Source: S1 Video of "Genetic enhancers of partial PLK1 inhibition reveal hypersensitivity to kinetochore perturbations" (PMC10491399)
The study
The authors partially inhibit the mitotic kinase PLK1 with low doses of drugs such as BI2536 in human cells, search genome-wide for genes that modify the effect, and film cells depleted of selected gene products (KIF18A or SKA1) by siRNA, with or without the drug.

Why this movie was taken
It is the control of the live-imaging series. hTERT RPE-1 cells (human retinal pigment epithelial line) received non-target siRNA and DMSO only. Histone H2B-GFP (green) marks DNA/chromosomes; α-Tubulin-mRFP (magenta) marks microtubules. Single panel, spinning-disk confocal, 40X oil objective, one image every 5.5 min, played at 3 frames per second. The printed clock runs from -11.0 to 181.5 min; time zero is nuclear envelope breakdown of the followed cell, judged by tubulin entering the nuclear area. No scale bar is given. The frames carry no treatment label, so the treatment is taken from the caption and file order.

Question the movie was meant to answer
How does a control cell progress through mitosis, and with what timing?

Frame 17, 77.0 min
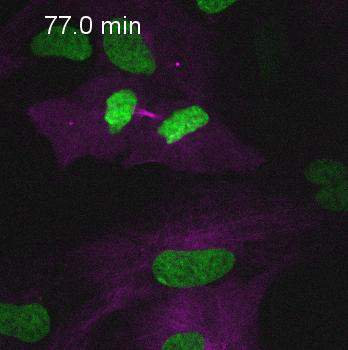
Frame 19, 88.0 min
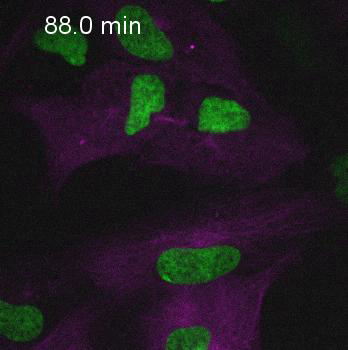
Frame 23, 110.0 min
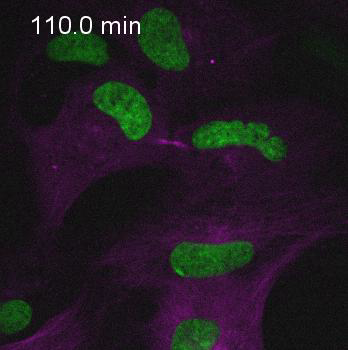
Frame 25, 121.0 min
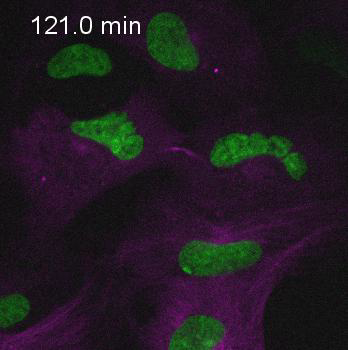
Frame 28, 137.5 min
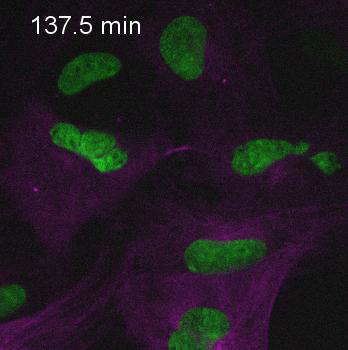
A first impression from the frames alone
A smooth, decondensed G1 nucleus crumples within one 5.5 min interval, just after the bridge buckles. Seen: the nucleus is smooth at 110 min and only dented at 115.5 min. By 121 min it is tapered, scalloped and brightly rimmed at one end. The bridge is nearly straight at 110 min and sharply kinked at 115.5 min, one frame before the crumpling. Inference: a sudden loss of tension across the daughter pair, or cortical recoil, could release stretch on the nucleus. Sudden deflation after an envelope rupture would also be fast and leave slack membrane. No clear tubulin entry into the nucleus is seen, which weakens but does not exclude a rupture. One coincidence in one cell does not show cause.

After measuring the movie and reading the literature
A daughter nucleus folds within minutes, bridge unlikely
In one control human cell a smooth daughter nucleus folded within about five minutes; its own cell edge was retracting at that moment, the suspected release of tension in the bridge to its sister is not supported, the true cause is untested, and similar nuclear wrinkling is already known.

What cannot be settled first: the cause. These films have no lamin, actin or NLS marker, no z-stack and only 5.5 min sampling.

What is seen: in one control cell, a smooth daughter nucleus is dented at 115.5 min, clearly folded at 121 min, and three-lobed soon after. Its outline bending is 4.3-8.4 in all 8 earlier frames and 12.4-32.1 in all 12 later ones. No shape number is decisive alone, because an unfolded neighbour reaches 23 on the same scale and solidity falls gradually. Frame 25 is also dimmer in three nuclei, but the clefts outlast it.

The bridge explanation fails its checks. The bridge does kink one frame earlier, path-to-chord 1.21. Yet only 1 of 3 clear scalloping events follows a kink. The daughter nuclei move apart throughout, 117 to 134 to 142 px. The sister folds 4-5 frames before the kink, a nucleus in S8 folds beside a straight bridge, and the S5 bridge bends without comparable folding. A rupture is unsupported: area recovers and tubulin stays excluded, though a brief leak could be missed.

The first reader did not mention that the upper edge of this cell sweeps down to the nuclear surface in the same interval, while the nucleus jumps 20 px. In S8, too, a gap opens beside the nucleus on its scalloped face. So margin retraction accompanies 2 of 3 events. The third counts against it as a general cause: the sister scallops inside a spread cell, with almost none of its surround outside the cytoplasm. Nor does frame-by-frame change in bending follow edge exposure (rho 0.05) or displacement (rho 0.30) over 19 intervals, and jumps of 15-23 px happened without scalloping. I therefore keep local cell reshaping as the leading account for this nucleus only, at about 50%. Tilt and intrinsic, centrosome-linked lobulation remain live alternatives.

The source paper uses the film for mitotic timing, ends its figure at anaphase, and measures nuclear shape only in fixed cells. The nearest paper I opened shows reversible wrinkling in untreated live MCF10A cells as neighbours press together, without leakage, and in RPE-1 after actin loss or rounding. Spare lamina area that folds is also established. What is left as new is only the setting, early-G1 RPE-1 sisters, in a handful of nuclei. Filming lamin, actin and NLS in z every 30 s, with bridge cutting, would separate the causes.

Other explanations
Roll, tilt or changed optical section (about 20%). For: frame 25 dims globally, and plane or projection is not stated for live imaging in the passages read. Against: folds persist for 12 frames, neighbours keep their outlines by eye. A z-stack is required and absent.
Intrinsic lobulation by centrosome/microtubule or other internal forces without margin retraction (about 17%). For: R folds on the side away from its tubulin focus with no retraction. Against for L: the simultaneous edge sweep. Untested.
Bridge tension release (about 7%). A kink just before folding is seen in 1 of 3 events. Against: L-R distance rises 116.8, 134.3, 142.3 px in frames 23-25 (computed); R folds 4-5 frames before the kink (though its bridge is partly out of focus); the S8 nucleus folds beside a straight bridge; the S5 bridge curves or kinks in frames 44-47 without comparable nuclear collapse.
Envelope rupture and deflation (about 6%). Against: area dips 5% and recovers, no tubulin equalisation, later growth to about 2400 px. For: small rise of magenta inside; a brief or small leak is not excluded without an NLS marker.

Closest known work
Nearest: PMC13650492 (opened in passages). Wrinkles appear and disappear in untreated live MCF10A as neighbouring nuclei approach, and after acute cell rounding or actin loss (also in RPE-1), without NLS leakage. Same: fast, apparently rupture-free nuclear folding when cell geometry changes. Differs: not identified early-G1 sisters, lamin marker, mainly MCF10A, untreated RPE-1 wrinkle rarely. Left as new: only the case of early-G1 RPE-1 sister nuclei.
PMC10308086 (opened in passages): excess lamina area is stored in folds in rounded or partly spread cells and smoothed on spreading. Differs: model and fixed cells.
PMC9376816 (abstract only): nuclei indent around obstacles without rupture.
PMC9730121 (abstract only): bridge tension and abscission; abstract does not mention nuclear folding.

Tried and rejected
Bridge recoil: not supported. Deflation: not supported. Displacement as predictor of folding: no correlation in L (n=19 intervals) or R (rho -0.29, n=8). Margin retraction as a graded predictor: no correlation in L or R (rho 0.48, p 0.23); it survives only as timing in 2 of 3 events. Fine-notch index: too noisy; S5 values near 2% and merged S8 lobes were not used. Bright rim at one end: not tested separately. Bridge fragments in frames 20 and 30 not used as lengths.

